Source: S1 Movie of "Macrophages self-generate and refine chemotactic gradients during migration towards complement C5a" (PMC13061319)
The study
The authors film mouse bone marrow-derived macrophages (BMDMs) in Insall chambers, in which two wells are joined by a bridge, and test how the cells move in different arrangements of the chemoattractant complement C5a.

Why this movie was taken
It compares cells given the same C5a concentration everywhere at the start with cells given none. Left panel: 10 nM C5a initially in both wells and on the bridge. Right panel: negative control, no C5a. (The published caption swaps left and right; the labels printed in the frames are followed here.) In both, the cells are loaded in the top well (1.5 million per ml); the bottom well has no cells at the start. The methods say cells were given LPS (10 ng/ml) the day before chemotaxis experiments. Phase contrast, 10x objective, no fluorescent marker, 37 °C. One frame every 10 min; printed clock 00:00 to 18:00 h. Scale bar 200 µm.

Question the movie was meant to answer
Do macrophages starting in uniform C5a move differently from those without C5a, in direction, distance, number, shape and arrangement on the bridge?

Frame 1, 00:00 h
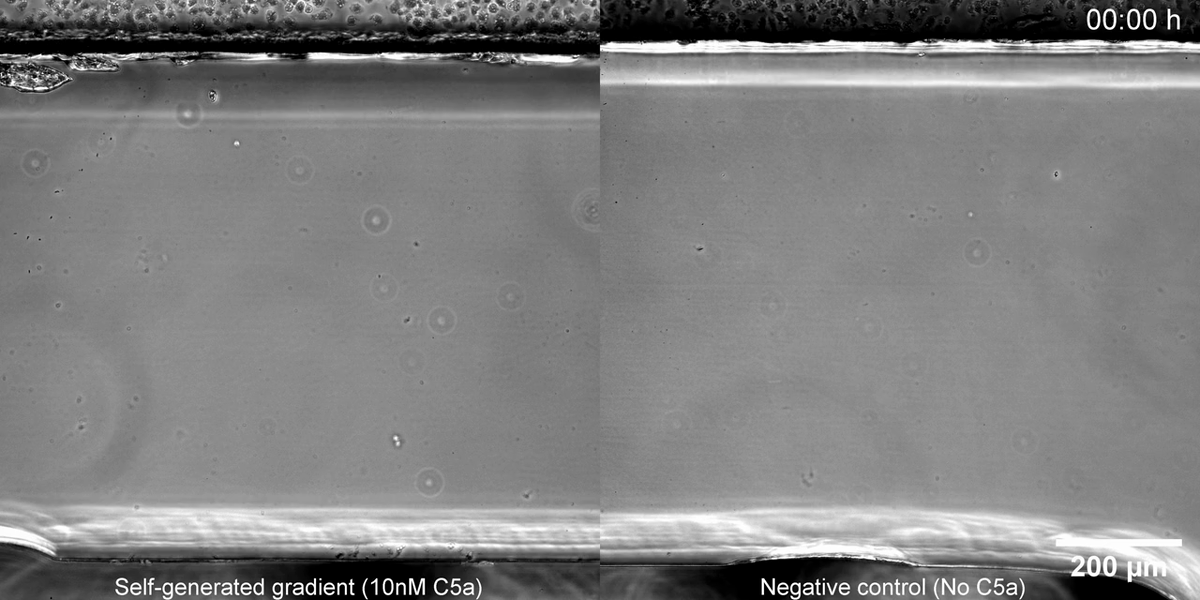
The macrophages are still at their starting line: they crowd the loaded well at the top of both panels, and the bridge is essentially empty apart from specks and perhaps an isolated rounded body. Any cells that later populate the bridge should therefore have come mainly from that well.

BMDMs are adherent cells that crawl by pushing out actin-rich lamellipodia and pulling up the rear. They sense C5a mainly through C5aR1, a Gi-coupled receptor; a difference in receptor occupancy across the cell biases protrusion toward the higher concentration. Uniform C5a offers no such difference, so at first it could only stimulate undirected movement. Other cell types, however, make their own gradients by internalising or degrading attractant. If macrophages do this, the crowded well would become depleted while the cell-free bridge and far well stay rich, and cells at the edge would be drawn outward. The printed label "self-generated gradient" states that interpretation, but C5a itself is invisible here.

The control shows how far LPS-primed cells spread by random motility and crowding alone. With about 0.7 mm of open bridge to cross, directed and random movement should separate over 18 h. Both bridges start comparably bare, so neither population has a visible head start.

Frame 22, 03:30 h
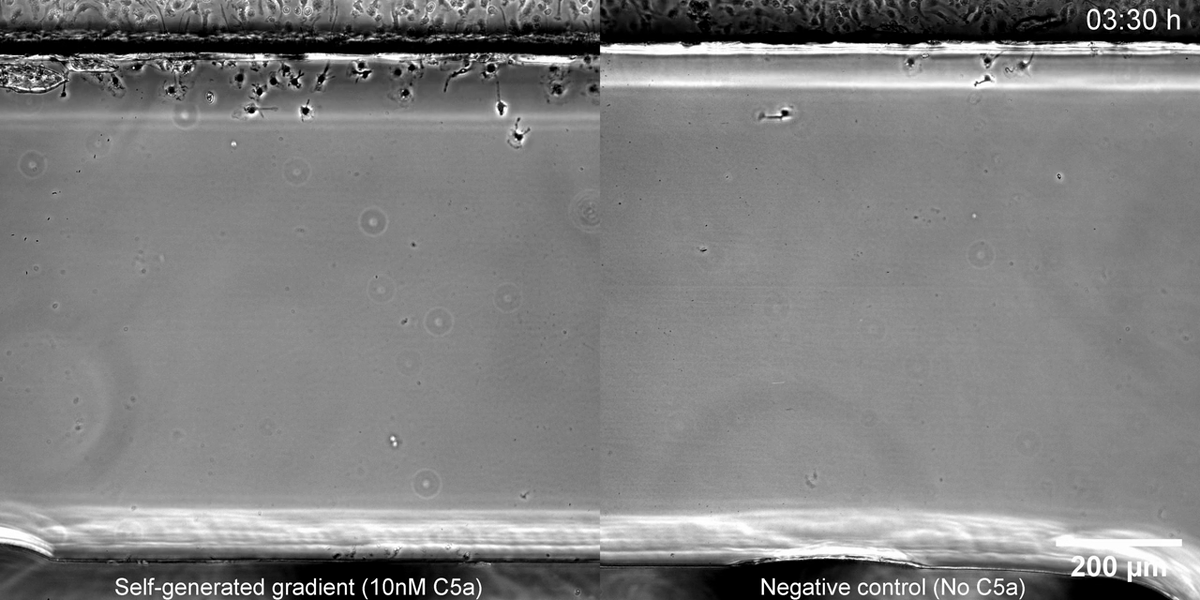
C5a is already drawing many more macrophages out of the well, although it has not yet carried them farther. The first cells reach both bridges at about 01:10 h, but recruitment then diverges: by 03:30 h roughly 20 or more occupy the near edge with C5a, against about five without. Several C5a-exposed cells have a broad front facing the open bridge and a thin tail trailing toward the well, the polarity expected of outward crawling.

The foremost C5a cell is only about 120 µm out. One control cell went farther, to about 155 µm by 02:40 to 03:00 h at roughly 100 µm/h, but then reversed, and by 03:30 h it lies sideways near 100 µm. A cell without C5a can therefore crawl fast and straight for over an hour; what it lacks is a reason to keep its heading.

The steady outflow fits cells depleting C5a in the crowded well and following the richer side. Uniform C5a simply raising motility, combined with crowding, could also produce it, as could unequal cell density at the edge. Sustained outward movement farther across the bridge would help distinguish these.

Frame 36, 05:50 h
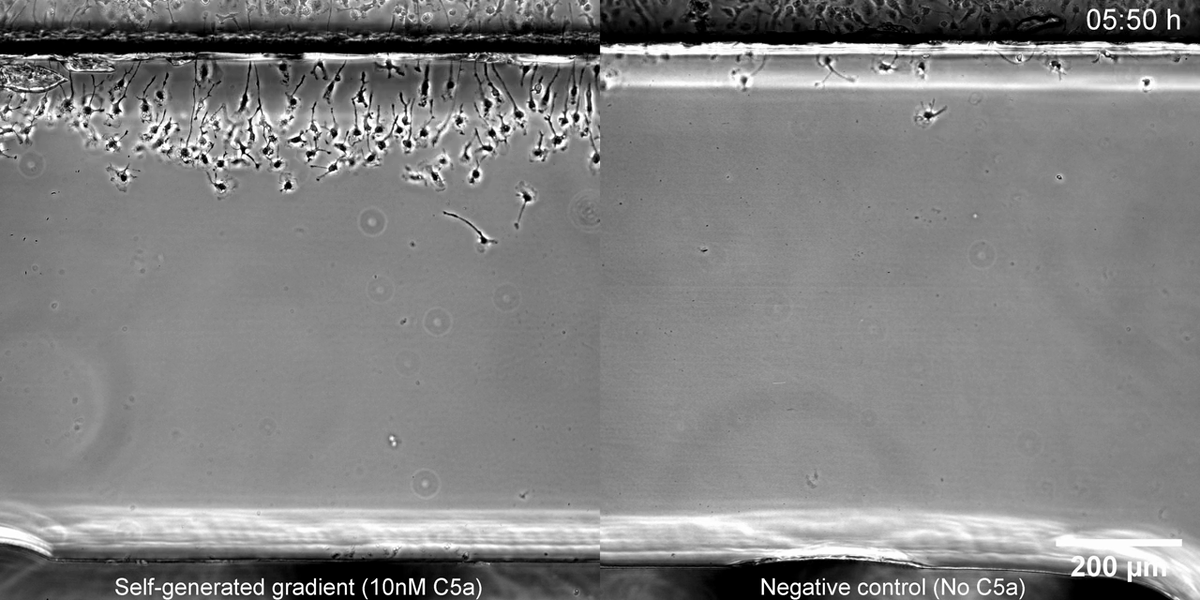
The C5a-exposed macrophages are now moving as a directed, collective wave. Roughly 80 occupy the near part of the bridge. Their front first creeps out of the well, at perhaps 30 to 40 µm/h, and from about 04:40 h advances at roughly 75 µm/h, reaching 140 to 160 µm. Most cells in it have parallel tails trailing to the well, so they share one polarity, and their bodies crowd just behind the leading edge.

This strengthens the self-generated gradient: cells probably deplete C5a behind and among themselves, leaving a rise at the front, and the slow start could be the time they need to do so. Crowding or heightened motility alone should give looser alignment and a more diffuse edge.

The early leader ran ahead until about 04:20 h, then nearly stalled, and a long-tailed cell overtook it, reaching about 300 µm. The leader may have run into C5a high enough to saturate its receptors, which blunts sensing (PMC7066204).

The control holds only about eight cells, all near the edge; one reached about 145 µm by 04:40 h, then drifted back, so motility there lacks outward persistence.

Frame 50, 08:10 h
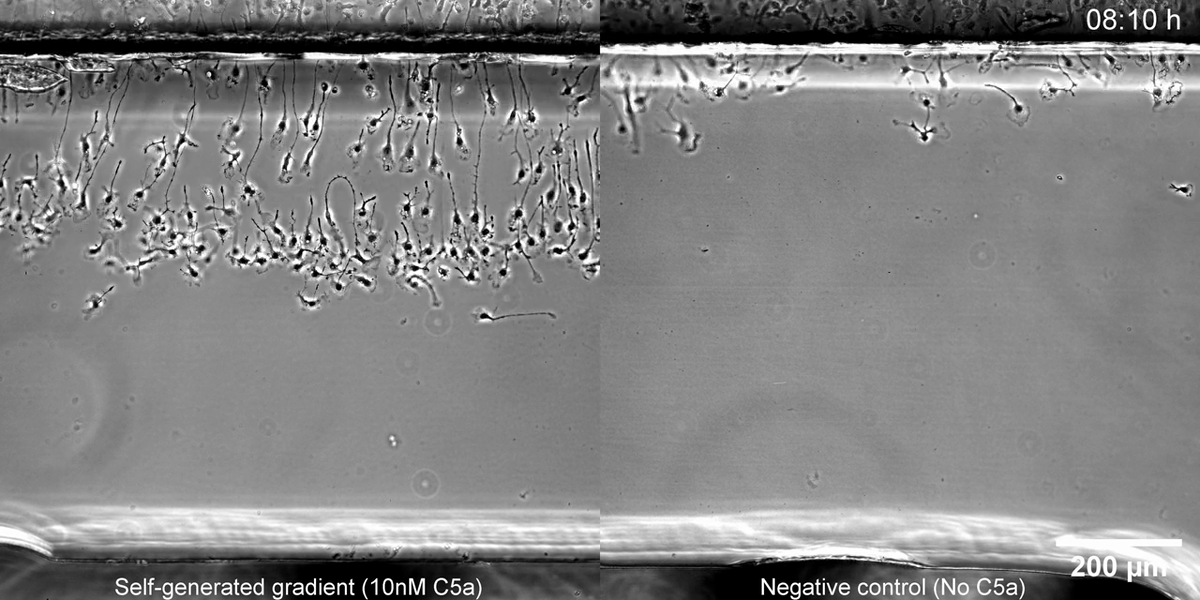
The C5a-exposed macrophages are holding together as a travelling wave at a steady pace: the dense front moves from about 160 to 340 µm out, roughly 75 µm/h, the same as in the hour before. Cells now thin out behind this crest, so the wave is separating from the well, while long-tailed followers still head outward. That is what a moving sink predicts: the crest probably removes the C5a it reaches, so the rise travels with it.

The runaway cells fit this. By about 06:40 h the leaders seem to have doubled back, one leaving a thin process pointing outward, and the band catches up by 07:20 h. Ahead of the crest C5a is probably too high for near-saturated receptors to read, offering little direction, although chance turning would look the same.

The control now holds about 30 cells, mostly near the edge, so some spreading needs no added C5a. Its farthest cell reached about 240 µm by 07:20 h, then wandered, and no band follows it.

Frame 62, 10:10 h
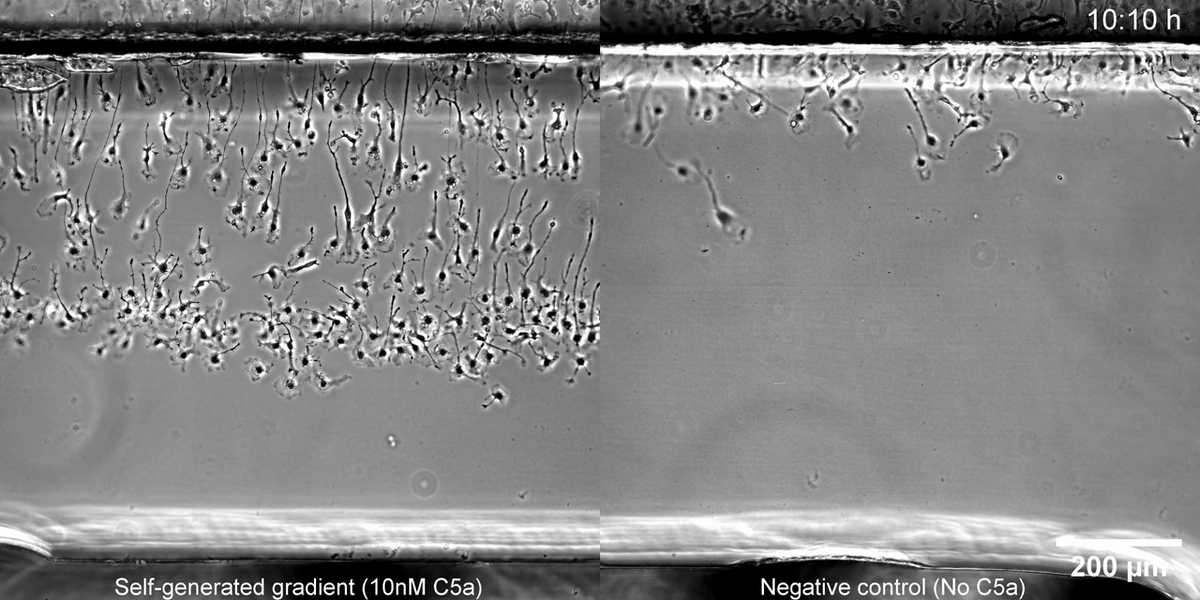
The C5a-exposed macrophages keep their travelling wave intact at an unchanged pace: the dense front moves from about 340 to 480 µm out, around 70 µm/h. The crest has not dispersed with distance, which favours continual renewal of a local gradient. Crest cells are crowded, with broad lamellae and often short or branched processes, while long-tailed followers still head outward behind them, drifting about 40 µm/h outward and hardly at all sideways. In other self-generated gradients the cells left behind lose direction (PMC4794234), so depletion here is probably incomplete, leaving a shallower cue, though other follower guidance is possible.

A new leader repeats the earlier pattern: it runs ahead to about 560 µm by 09:30 h, stalls, then slips sideways and slightly back as the crest closes in, as expected where receptors near saturation.

The control now has roughly 55 cells, mostly near the edge. One crawls steadily out to about 265 µm at near wave speed, while the former farthest cell returns toward the well. The wave therefore differs mainly in shared direction and recruitment, rather than in how fast a cell can crawl.

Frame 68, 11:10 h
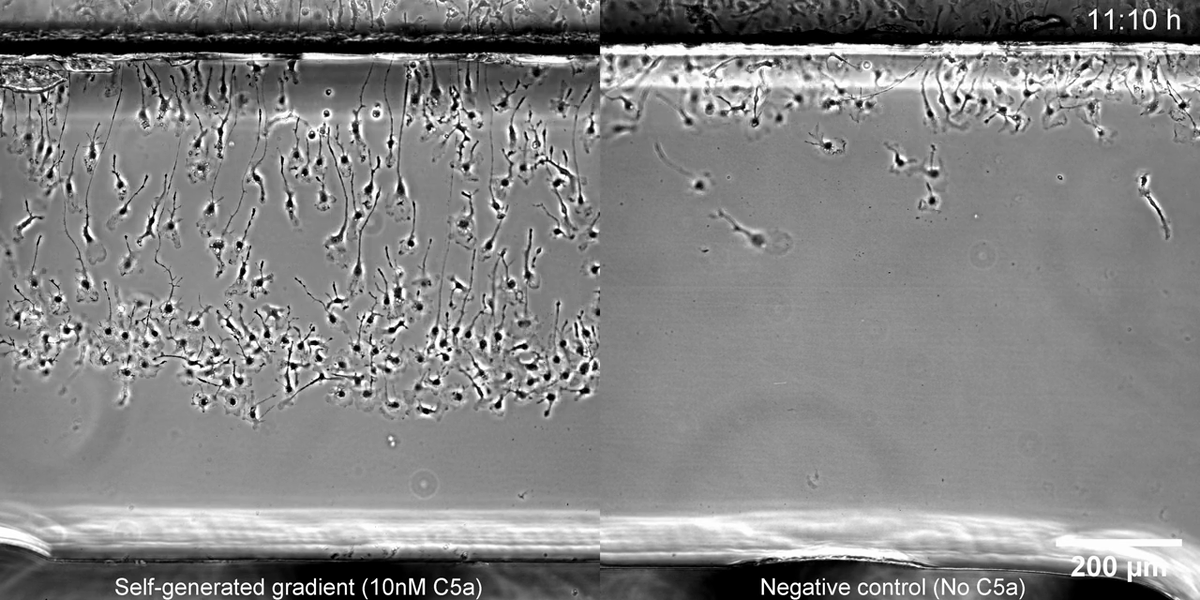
The C5a-exposed macrophages still advance as a wave, but a little more slowly: the dense front moves from about 480 to 535 µm out, roughly 50 to 55 µm/h, against about 70 before, with its foremost cells about 150 µm from the far well. Cells just ahead of the band are overtaken, the former leader by about 10:30 h. Long-tailed followers nearly match the front's pace and join the crest's rear, so a residual cue probably persists there.

A protein as small as C5a should diffuse across the bridge within hours, so its rise probably extends from the crest to the far well, whose large volume keeps supplying it. As that path shortens the crest should meet more C5a and near-saturated receptors, which could be starting to slow it; crowding is an alternative.

The control has perhaps 65 cells, still mostly near the edge. Its farthest cell slows, drifting obliquely to about 300 µm as its tail shortens. Others crawl sideways toward neighbours, including two that converge near 11:00 h, so motility continues there without a shared heading.

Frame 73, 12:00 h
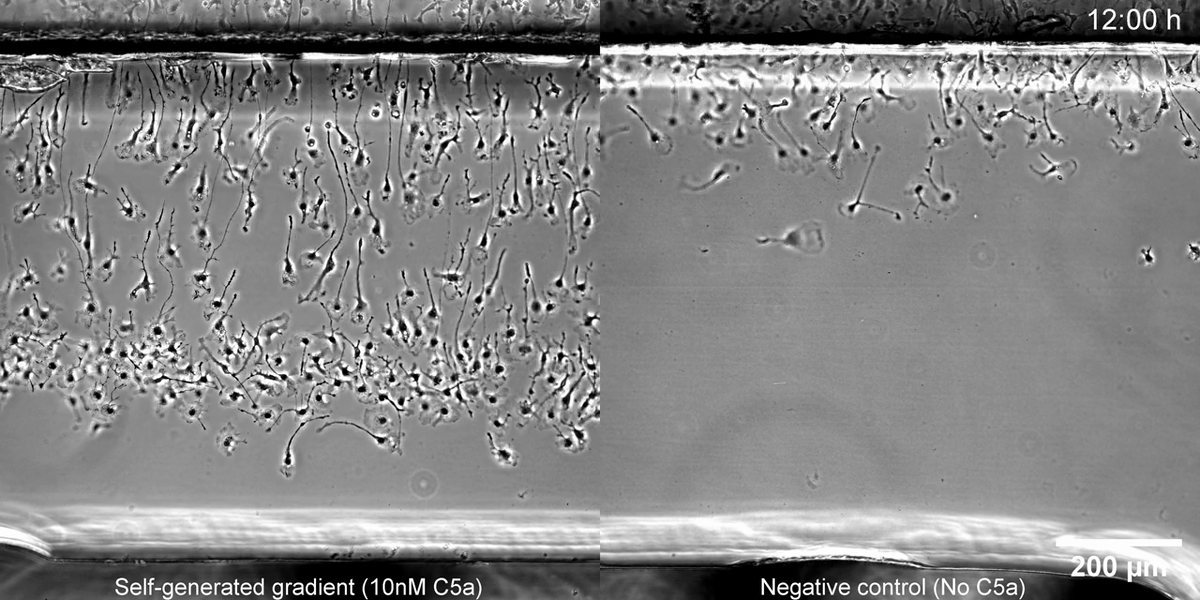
The C5a-exposed macrophages keep slowing gently as a group while individuals break ahead. The dense front gains about 40 µm, just under 50 µm/h, well below the 70 or so it kept until 10:10 h. From about 11:40 h several leaders detach. The fastest crawls outward at well over 100 µm/h and ends about 60 to 70 µm from the far well, so a cell ahead of the band can still move fast and straight.

The crest may be meeting more C5a than it can clear: diffusion from the far well has a shorter path, which would raise receptor occupancy and blunt sensing within the band. Crowding could also explain the slowdown.

The control's edge population thickens to roughly 80 cells, reaching about 150 µm, several with tails toward the well, so outward polarity can arise without added C5a, perhaps from crowding. Its former farthest cell mainly crawls sideways, flattening into a broad lamella at about 300 µm. A compact cell overtakes it, running from about 245 µm at 11:30 h to 330 µm, faster than the C5a crest, but nothing follows it and no band forms.

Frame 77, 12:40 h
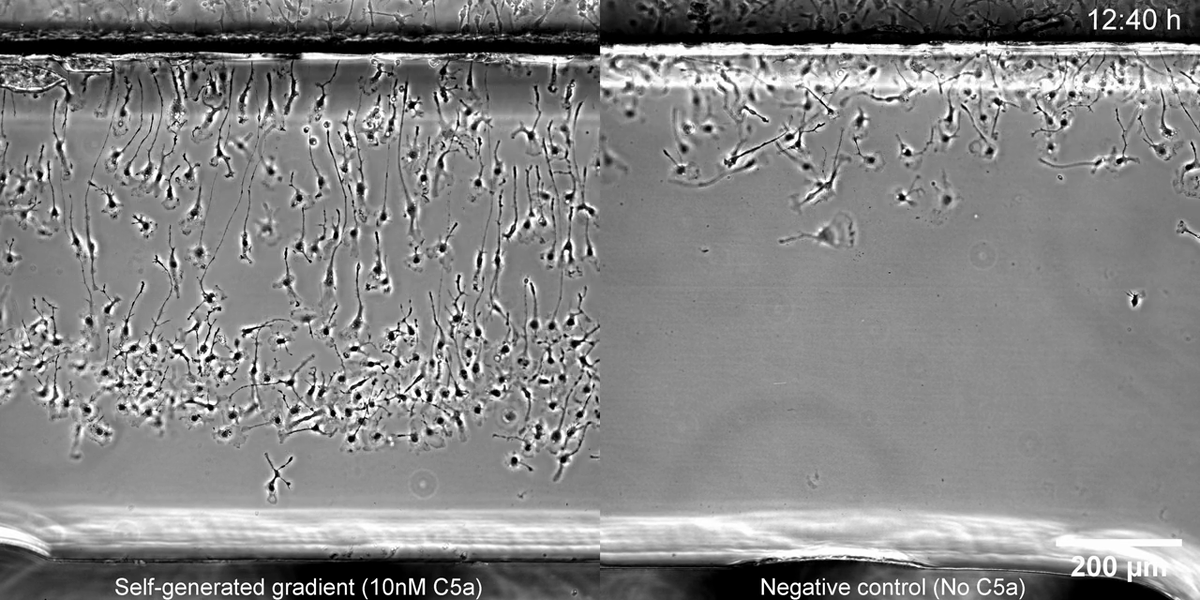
The C5a-exposed macrophages go on slowing as a group: the dense front gains only about 20 µm, roughly 30 µm/h, less than half its earlier pace. The slowdown has now lasted well over an hour, so it is not a passing fluctuation. Well-aligned followers still head outward at very different speeds, roughly 45 to 85 µm/h, while at least one branched cell between them makes little progress. Followers moving faster than the crest argue against a general loss of motility; the crest itself may read C5a poorly because the nearby far well resupplies it, or crowding may hold it.

The fastest leader pauses between about 12:10 and 12:30 h, with thin processes pointing several ways, then pushes out a new broad front and pulls its body some 25 µm outward, about 25 to 30 µm from the far well. Near-saturated receptors could have deprived it of direction for a time, but its recovery shows that it can still choose the outward side.

In the control, edge cells branch and crawl in mixed directions. The compact cell zigzags on to about 400 µm, having averaged over 100 µm/h since 11:30 h, and no group follows it.

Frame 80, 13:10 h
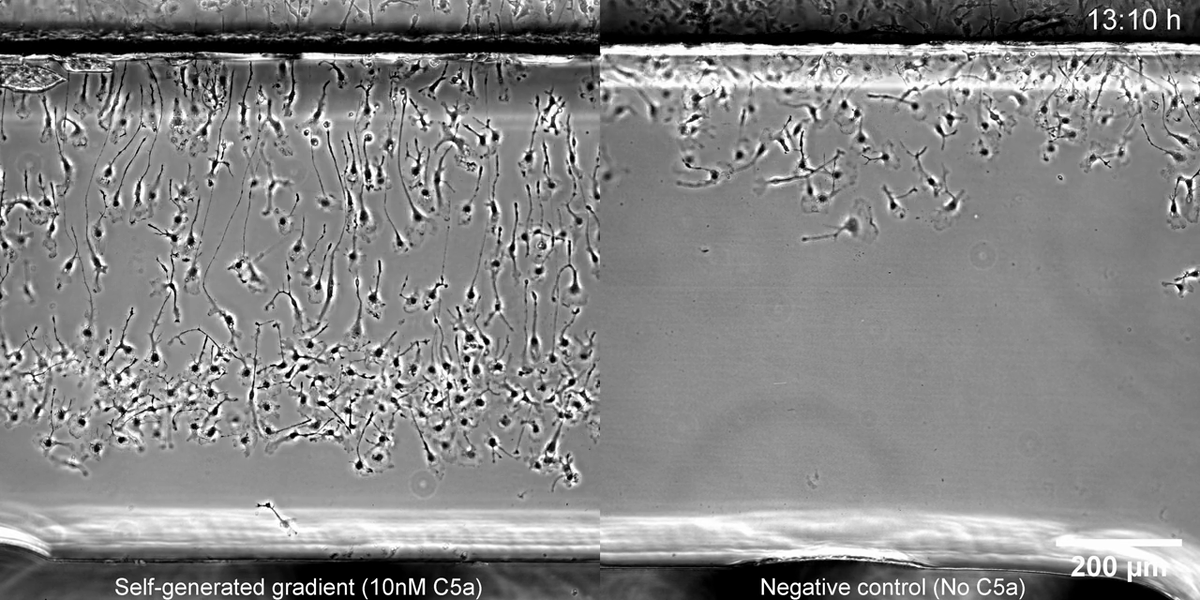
The C5a-exposed macrophages keep advancing, and the first has stepped onto the far well's edge. After its pause the leader runs outward about 60 µm in 30 min and by 13:10 h lies on the sloping edge, with a thin tail behind and a broader front toward the well. Neither saturated receptors nor the change of surface stopped it for good, though its heading could owe something to chance.

The dense front gains only about 20 to 25 µm, its foremost cells now about 50 µm from the far well. Crest cells remain crowded and branched, while followers keep coming. One has turned obliquely, its tail, over 200 µm long, kinked where it turned: the front is steering while the rear stays attached. Elsewhere two followers converge and one stalls as they meet, so contact may override the weak cue behind the crest.

The control's farthest cell wanders sideways and loses about 25 µm, while the broad-lamella cell barely advances.

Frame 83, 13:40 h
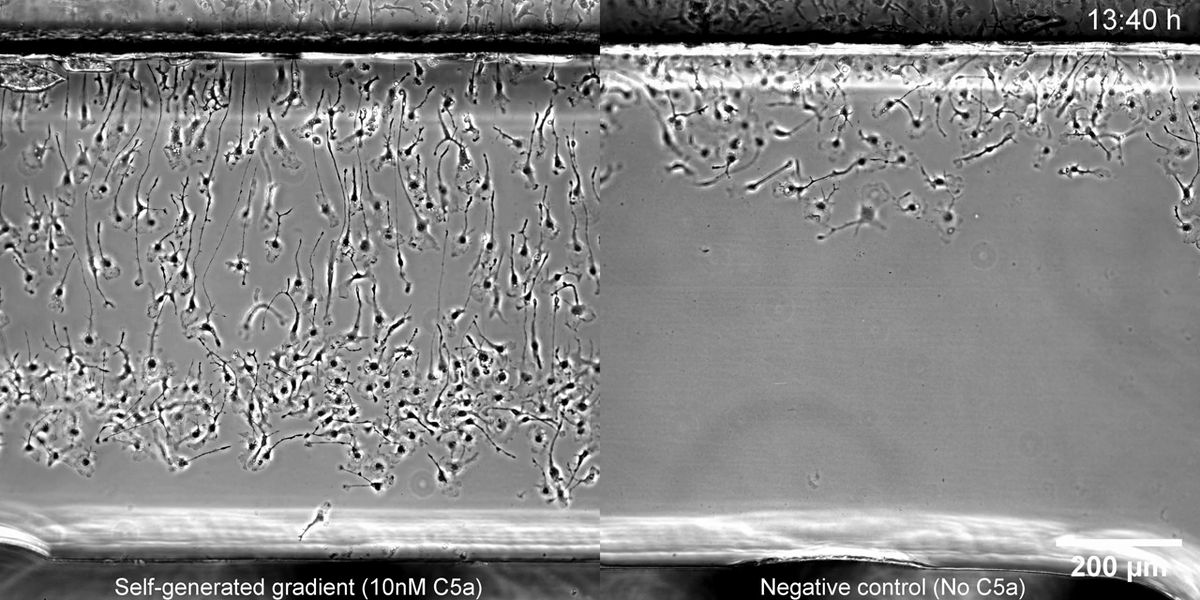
The C5a-exposed macrophages are closing on the far well more slowly, and their leader turns round at its brink. It slides about 50 µm along the well's edge, branches at 13:30 h with one process touching the drop-off, then by 13:40 h has its broad end toward the bridge and its body some 25 µm back, so it has probably lost its outward polarity there.

The dense front gains only about 10 to 20 µm, with its foremost cells within about 30 µm of the well. At the band's rear, long-tailed cells nearly stall, two gaining only about 10 µm and the kinked-tail cell almost nothing, while a follower farther back covers about 45 µm. Shallow C5a just behind the crest, crowding or still-attached tails could each explain that. An out-of-focus cell, probably on the opposite surface, also moves outward, as a dissolved cue would predict.

In the control, more cells fill the edge without a shared heading; the small farthest cell is no longer visible, probably having wandered out sideways.

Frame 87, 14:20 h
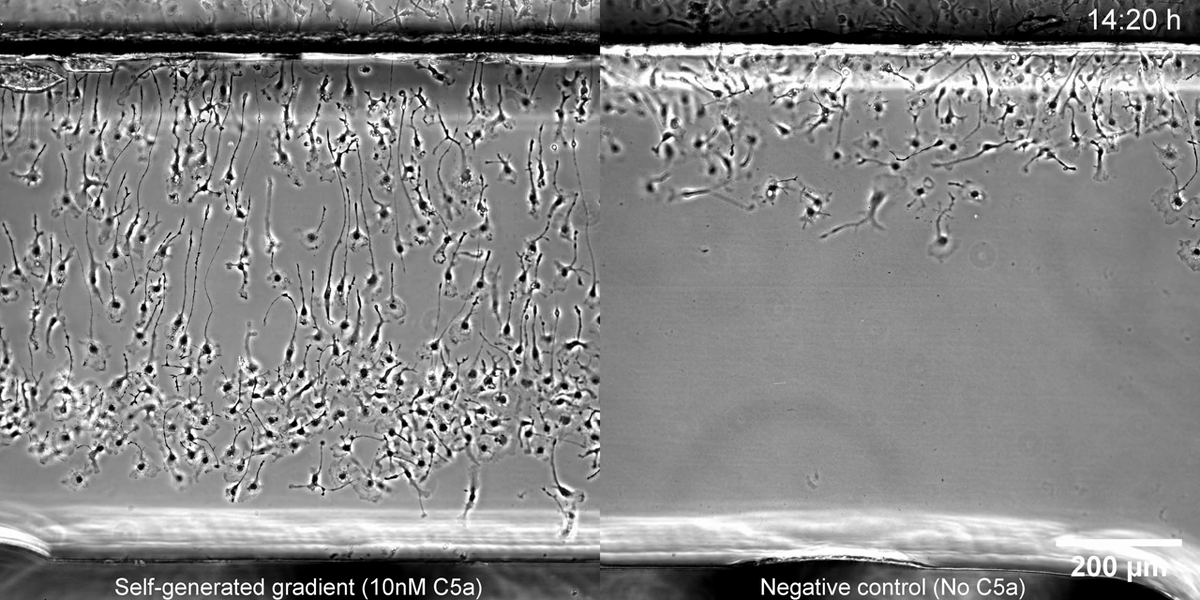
The C5a-exposed macrophages keep moving as a band but slow near the far well, while their leader reverses. It pulls its body off the well's edge, leaving a thin process pointing back at the well, and by 14:00 h has retreated about 50 µm to the crest's foremost cells. It probably found no readable outward cue there, although contact with crest cells or the edge itself could also have turned it.

The dense front gains roughly 20 to 30 µm in 40 min, and a different cell now extends its front onto the edge. At the band's rear, one long-tailed follower retracts its tail and flattens into a broad lamella, gaining under 20 µm, so attached tails alone do not explain the stalling. The kinked-tail cell recovers, gaining about 35 µm. An out-of-focus cell meanwhile unbends and drives some 65 µm outward into the crest.

In the control, one cell advances about 40 µm to roughly 300 µm out, while the broad-lamella cell elongates obliquely; neighbours share no heading.

